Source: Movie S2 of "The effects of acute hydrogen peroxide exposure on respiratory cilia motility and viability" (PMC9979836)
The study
The author incubates freshly isolated pieces of mouse (C57/BL6) trachea for 10 min in medium with hydrogen peroxide (H2O2, 0.1–1%) or without it (sham), washes them, and examines cilia motility, fluid flow over the ciliated epithelium and cell death 0–120 min later.

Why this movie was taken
It illustrates how flow is measured. Top panel (A, "Control"): sham-treated trachea. Bottom panel (B): trachea treated with 1% H2O2. Both are DIC images (63x oil objective, 37 °C) of the ciliated epithelium, with bathing L-15 medium containing 0.50 µm polystyrene microspheres. There is no fluorescent marker; the coloured dots and lines are manual ImageJ tracks, one colour per microsphere. The text cites this movie with samples imaged directly after treatment, though its caption gives no time point. Flow recordings were 20 s at 30 fps; the length of this clip in real time is not stated and no clock is printed. Scale bars 10 µm.

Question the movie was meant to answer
How do microspheres in the medium move near the epithelium in sham-treated and in 1% H2O2-treated trachea?

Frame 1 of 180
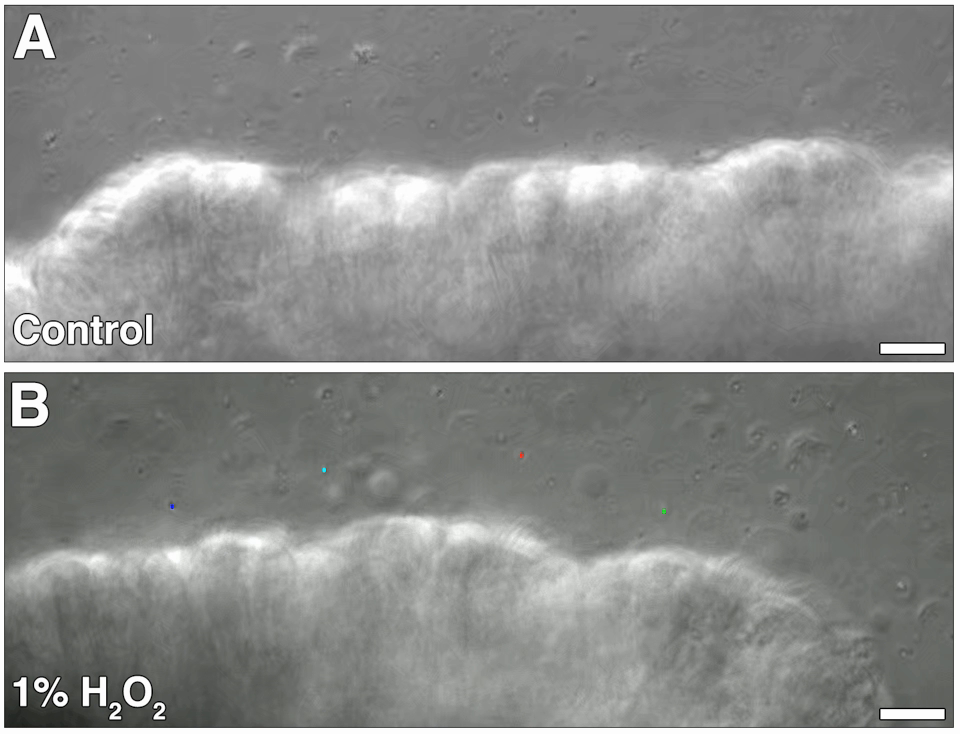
Each panel shows a piece of mouse trachea in side view, with its epithelium facing the bathing medium. In this tissue, multiciliated cells stand among secretory cells, and each carries hundreds of motile cilia. Axonemal dynein uses ATP to slide the microtubule doublets, bending each cilium in a fast power stroke and a slower recovery stroke. Because neighbouring cilia beat in a shared direction and slightly out of phase, they drive a steady current that in the living airway carries mucus toward the larynx. The 0.5 µm microspheres are passive tracers: directed travel would report ciliary pumping, whereas random jitter would be Brownian motion.

The experiment asks whether pumping survives ten minutes in 1% H2O2, an oxidant that could impair dynein, ATP supply or the cell itself.

At this moment both epithelia are still continuous, gently folded sheets, so the peroxide has not grossly stripped the surface. The control has a bright, hazy ciliary fringe, while on the treated tissue hair-like cilia remain and can be made out on the sloping flank. Cilia are therefore still present, but one still frame cannot show whether they beat. Four microspheres are marked above the treated tissue and none yet above the control, so flow remains unknown in both.

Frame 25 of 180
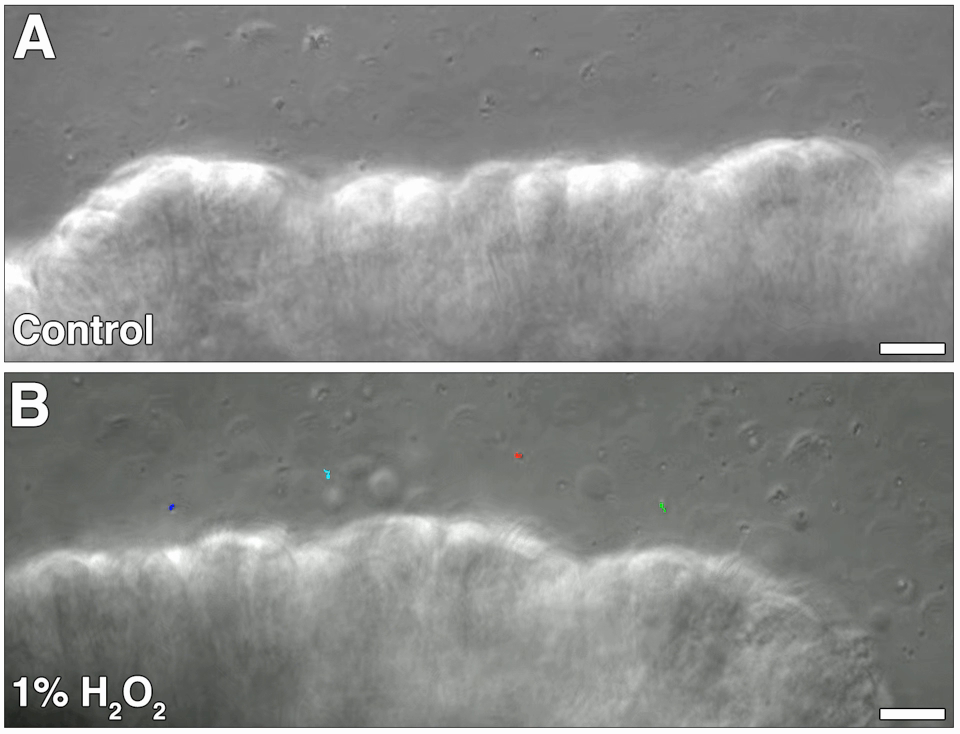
The control epithelium is pumping, and the peroxide-treated one shows no sign of doing so. Above the control, two neighbouring clumps of debris travel together about 7 µm along the surface, toward the sloping end of the tissue and slightly away from it. Random diffusion would not carry particles that large so steadily in company. Meanwhile the ciliary fringe on that rounded shoulder keeps changing outline, as beating cilia would make it do. The likely link is that the coordinated strokes drag the medium along, although drift in the chamber alone cannot be excluded from debris.

Over the treated tissue, the four tracked microspheres each wander only about 1 µm or less, in different directions. Brownian motion explains this, since a shared current would carry them the same way. The cilia on the treated flank keep essentially the same posture, so they are present but probably stalled. Whether dynein, ATP supply or the cell itself has failed cannot be told from this.

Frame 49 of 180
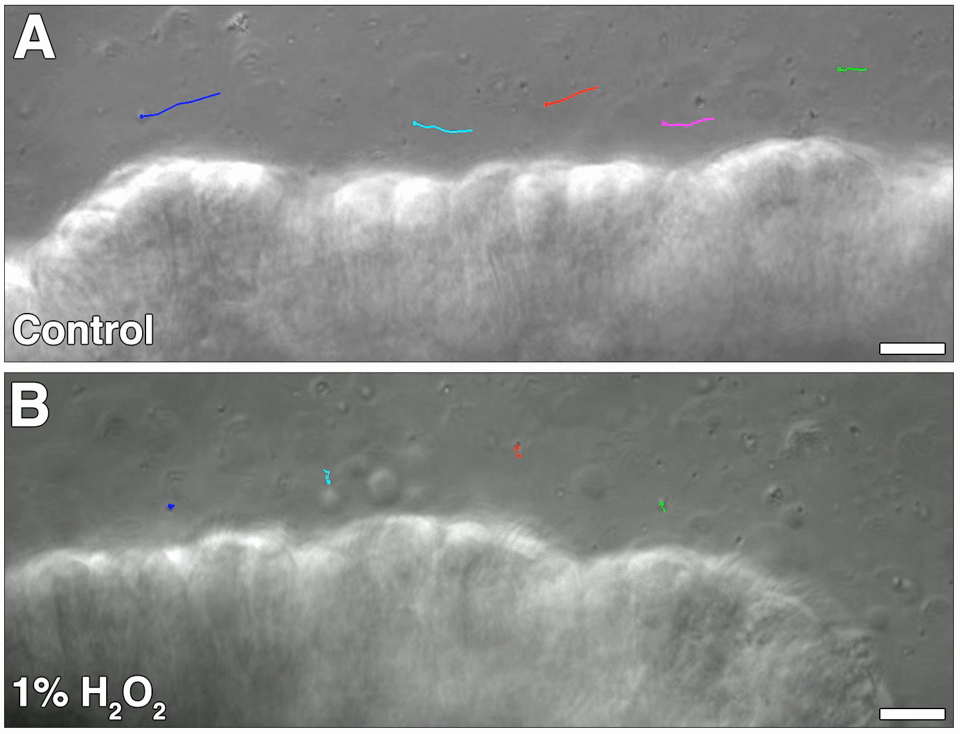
The control epithelium keeps propelling the medium along its surface, and five tracked microspheres now show this directly. All travel toward the sloping end of the tissue, the way the clumps were already going, so the new tracks mark the start of tracking, not of flow. Just before they appear, the debris clump jumps about 4 µm in a single displayed step, three to four times its usual advance; part of the recording is probably skipped there, so this is not a burst of pumping. From then on the microsphere nearest the rounded shoulder covers about 12 µm, three others about 8–9 µm, and the one farthest from the surface only 4–5 µm. Over human nasal cilia, bead speed falls with height above the ciliated edge (PMC5510807), whereas chamber drift should be slowest near the wall. Ciliary pumping therefore becomes more likely, although one slow microsphere is thin evidence. The steps of the five do not lengthen together, so the movie shows no surge shared by the whole sheet.

Above the peroxide-treated tissue, the microspheres retrace tangled paths within about 2 µm, and nearby debris barely moves. Thermal motion suffices to explain this: the treated cells keep their cilia but generate no detectable shared current.

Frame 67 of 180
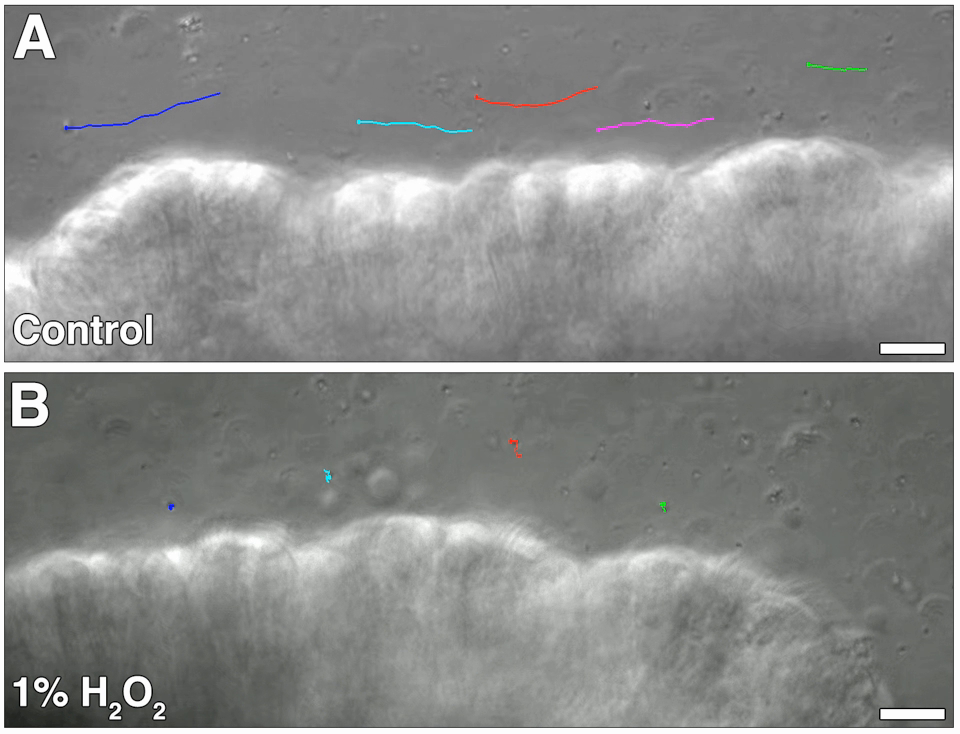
The control cilia keep driving a shared current. All five tracked microspheres continue toward the sloping end, the farthest-moving one gaining about 12 µm, three others about 9–11 µm and the slow one again about 5 µm. Above the rounded shoulder, a debris clump roughly 20 µm from the surface advances about 7 µm, while the microsphere below it covers nearly 12 µm, as expected if cilia pull the fluid from beneath.

Distance alone does not set speed, however, which qualifies my earlier reading: the slow microsphere lies about as far from the surface as one moving twice as fast. Local differences in ciliary activity, tissue contour or depth probably contribute. Each microsphere still lengthens and shortens its steps independently of the others, so any fluctuation in pumping is local, or lies within the jitter of manual tracking.

Over the peroxide-treated tissue, one microsphere wanders slightly away from the surface and the others stay within their small tangles. Diffusion still suffices, and the visible cilia show no clear beating.

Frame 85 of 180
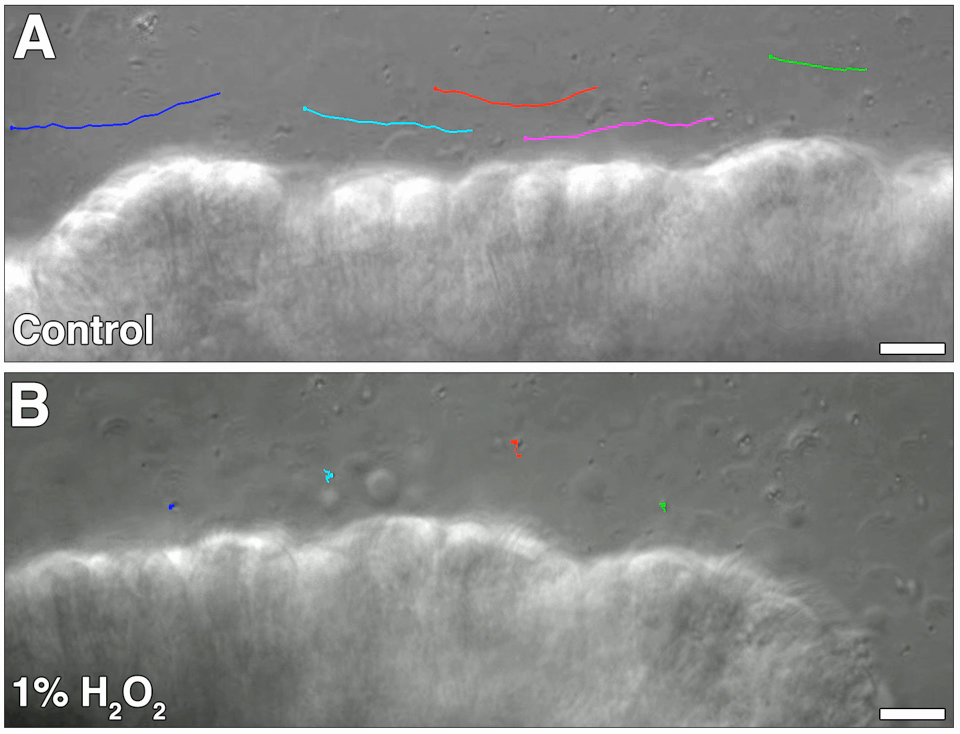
The control cilia keep moving the medium in one direction, and the pattern now fits pumping at the surface better. The microsphere skimming only about 3–4 µm above the cilia has become the fastest, gaining about 11 µm. The one near the rounded shoulder slows to about 8–9 µm as the epithelium falls away beneath it, probably because fewer active cilia now lie close enough to drag that fluid. Of two microspheres about 12–13 µm out, one gains about 6 µm over the whole interval. The other gains about the same before its track ends at frame 82, so it is still about a quarter faster. The twofold difference I noted earlier at matched distance was therefore partly temporary. Depth and local beating may still contribute, because the distant debris clump again gains about 7 µm and distance does not order every speed.

Over the peroxide-treated tissue, the microspheres stay within about 1 µm of where they were. A large rounded body near the surface also holds its place, and the flank cilia keep their posture, so those cells still produce no detectable flow.

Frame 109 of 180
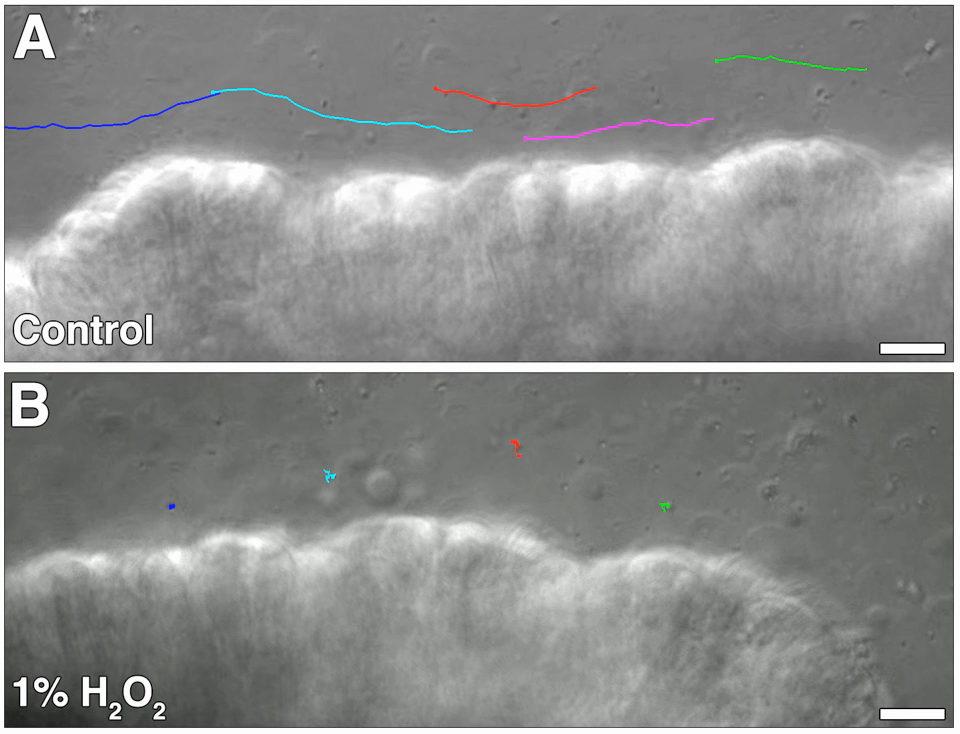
The control cilia keep pumping, and the current they drive now visibly bends with the tissue. The leading microsphere leaves the view past the sloping end by frame 88. Another gains about 15 µm, rising as it approaches the rounded shoulder, then levelling and dipping slightly as it crosses, about 9–10 µm above the cilia. It reaches the place where the leading microsphere's track began, so successive tracers share a similar streamline, as expected when viscous fluid is driven along a curved surface. The microsphere farther upstream gains about 8–9 µm. The two mid-epithelium tracks no longer lengthen, but unmarked particles downstream, close to the cilia, still travel the same way, so tracking ended without the flow stalling.

The microsphere crossing the shoulder takes uneven steps of about 1–3 µm, while the upstream one advances by a steadier 1 µm or so. Their steps do not match, which gives no sign of a surge shared along the sheet.

Over the peroxide-treated tissue, microspheres still jitter within about 1 µm, and the cilia on the flank show no clear strokes: pumping has not resumed.

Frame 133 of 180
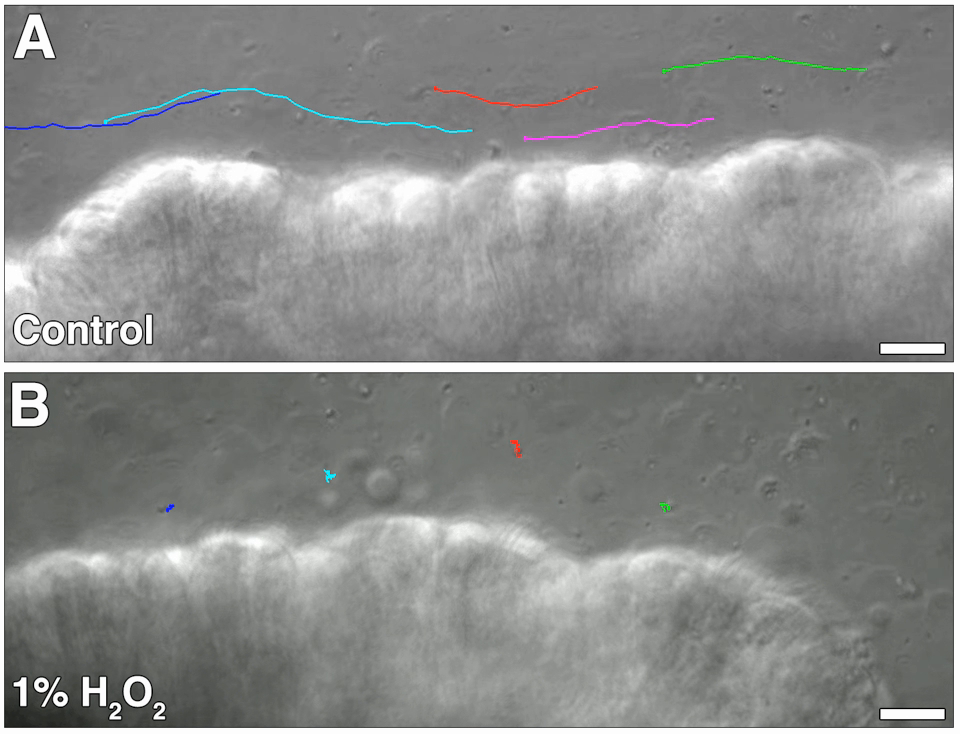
The control cilia sustain a steady, directed current: one microsphere has now crossed the rounded shoulder and is descending with the slope beyond it. It advances about 17 µm while dropping nearly 5 µm, and converges to within about 1 µm of the path taken by an earlier microsphere. Its average pace also resembles the one that tracer showed earlier near the shoulder, so the ciliated cells are probably renewing much the same flow pattern stroke after stroke. Any current passing this bump would bend, however, so the curve alone does not prove that cilia are its source.

The microsphere farther upstream, higher above the surface, travels about 8 µm in the same direction, in even steps of about 1 µm. The one on the shoulder moves about twice as fast and less evenly, by about 1–4 µm at a time. Local ciliary activity, diffusion or tracking error could each cause that unevenness.

Over the peroxide-treated tissue, the largest displacement is about 1 µm, with no common direction. Diffusion remains sufficient, and the flank cilia still show no evident beating.

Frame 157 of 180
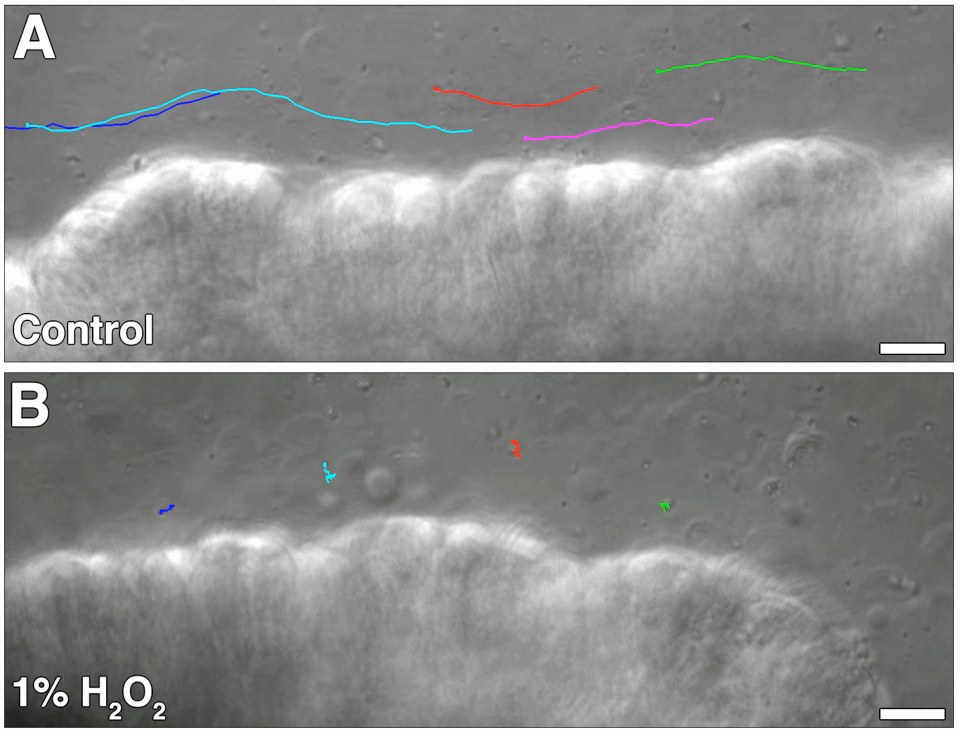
The control cilia are still pumping, but their grip on the fluid appears to weaken where the tissue falls away. The microsphere beyond the shoulder travels about 12 µm before its track ends at frame 154, and its average step falls from about 2.2 µm to 1.3 µm over the interval. It stops descending with the slope and levels off along the earlier tracer's path, so its distance from the nearest cilia grows from about 8 to 15 µm. The earlier tracer also slowed at the same place, from about 2.2 to 1.4 µm per step, so the slowing belongs to the place and not to one tracer. Meanwhile, what looks like one unmarked particle skims the shoulder, covering about 12 µm between frames 145 and 157. Fast transport beside the surface is what ciliary drive predicts, and the reverse of simple chamber drift. The upstream track stops after about 1 µm, probably because tracking ended, since flow continues over the shoulder.

Over the peroxide-treated tissue, one microsphere strays about 1.5 µm from the surface and another about 1 µm along it, while the rest barely shift. With no shared direction and no evident ciliary strokes, diffusion still suffices.

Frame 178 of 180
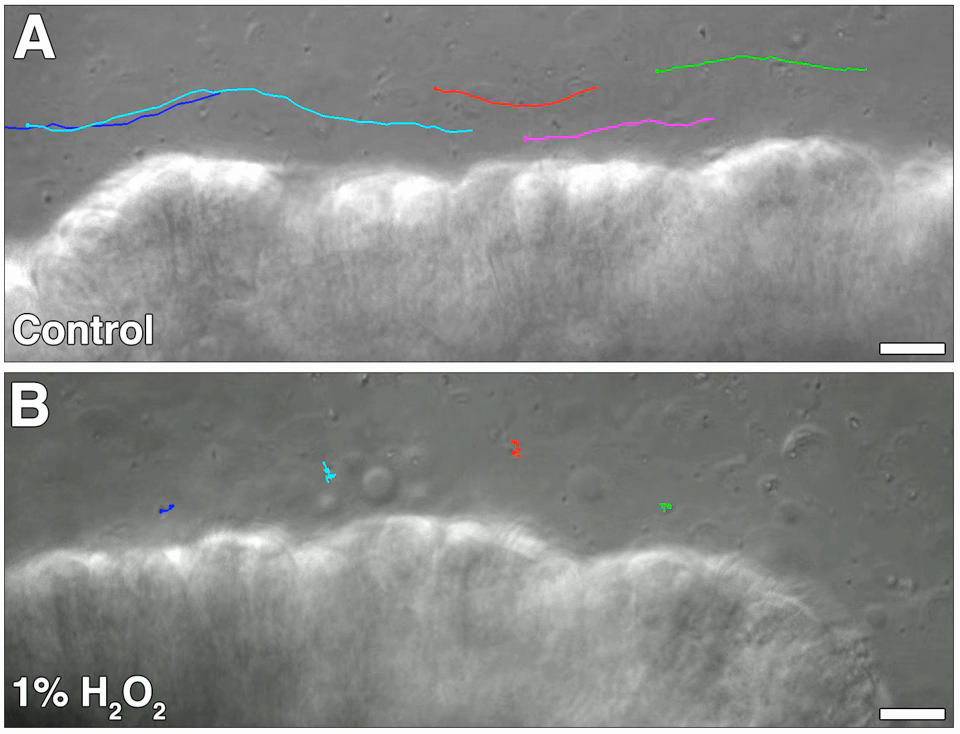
The control cilia are still pumping, although no tracked microsphere now reports it. All five tracks have stopped lengthening, but the particle that had been skimming the shoulder carries on down the slope beyond it, about 11 µm further by frame 172. It keeps within about 2 µm of the ciliary fringe, first moving about 3 µm per displayed step and then only 1–2 µm low on the slope. Fluid close to the cilia therefore follows the falling epithelium, where the higher tracers had levelled off. Other particles keep drifting the same way and the fringe on the shoulder keeps changing outline, so the halt of the tracks marks the end of tracking.

The completed tracks summarise the contrast. Control microspheres travelled about 25–70 µm, all in the same direction, whereas those over the peroxide-treated tissue stayed within patches only about 1.5–3 µm across. There, the flank cilia keep their posture and the large rounded body stays within about 1 µm of its starting place, so directed transport is absent even though cilia and a continuous epithelium remain. Oxidative damage to dynein, ATP supply or the cell itself could each stop the beat. This movie cannot separate them, nor show whether the loss is reversible.

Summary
Multiciliated cells of the trachea use ATP-driven dynein to bend their cilia in coordinated strokes, dragging the bathing medium along the epithelium. The control tissue appeared to pump throughout. Debris was already moving one way by frame 25, and by frame 49 five tracked microspheres followed. The current bent over the tissue contour, and around frames 109–133 a second microsphere joined the path of an earlier one across the rounded shoulder. Both slowed where the tissue fell away beneath them, while a particle beside the cilia followed the slope down (frames 157–172). Tracks ended at different frames, but the fringe and free particles were still moving at frame 178. Chamber drift was never strictly excluded: the current reached at least 20–25 µm from the surface with little further loss of speed. Even so, the fast transport beside the surface (frames 85, 157 and 172) favours cilia as the source.

The peroxide-treated epithelium stayed continuous and kept visible cilia, yet from frame 1 to frame 178 they showed no evident beating and moved no tracer directionally. The failure therefore preceded the recording, and no recovery appeared. Times are frame numbers because the clip's real duration is unknown; each image is held for about three frames, and a stretch appears to be skipped at frames 31–34.

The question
Control microspheres travelled 25–70 µm along the epithelium, all in the same direction, whereas those over the 1% H2O2 tissue jittered within patches about 1.5–3 µm across, with no shared heading. The movie answers the question clearly for these two samples: frames 49, 85 and 133 show directed transport against local wandering, and frame 178 shows the completed tracks. It answers only partly why. Loss of ciliary beating is the likely cause. The control fringe on the shoulder changes from image to image about seven times as much as the deep tissue does, while the treated flank changes scarcely more than the tissue beneath it. Beating was still not resolved cilium by cilium. One tissue piece per condition, hand-picked tracers and unknown real time prevent estimates of speed, dose dependence, cell death or reversibility.

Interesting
First, the treated microspheres wander much as free ones do. Particles over the treated tissue spread with roughly the square root of time (about 0.14 µm per axis in one image step and 0.37 µm in eight). Microspheres in the same study's tissue-free movie covered patches of about 1.5–4 µm over a similar number of images. Trapping in mucus is therefore not needed to explain the small tangles, although the treated ones are at the low end. The real timing is a guess: if successive images are 1/30 s apart, the control current is about 30–60 µm/s, near the 39–48 µm/s reported for submerged mouse trachea (PMC2654158), and the clip spans about 2 s. Confidence is moderate; mean-squared displacement with known timing, in treated and cell-free medium, would test it.

Second, flank cilia remain standing in a steady, inclined posture. They could be stalled by ATP loss or by damaged dynein. The posture is clear, the cause unknown; ATP imaging, and adding ATP to permeabilised cilia, would separate these.

Third, smooth rounded bodies hover near the treated surface and move only about 1 µm throughout. They could be blebs, shed cells or mucus droplets, or may predate treatment. They need not be tethered, since bodies a few micrometres wide diffuse slowly and no current carries them off. Confidence is low; membrane, mucin and viability dyes with z-stacks, before and after peroxide, would identify them.

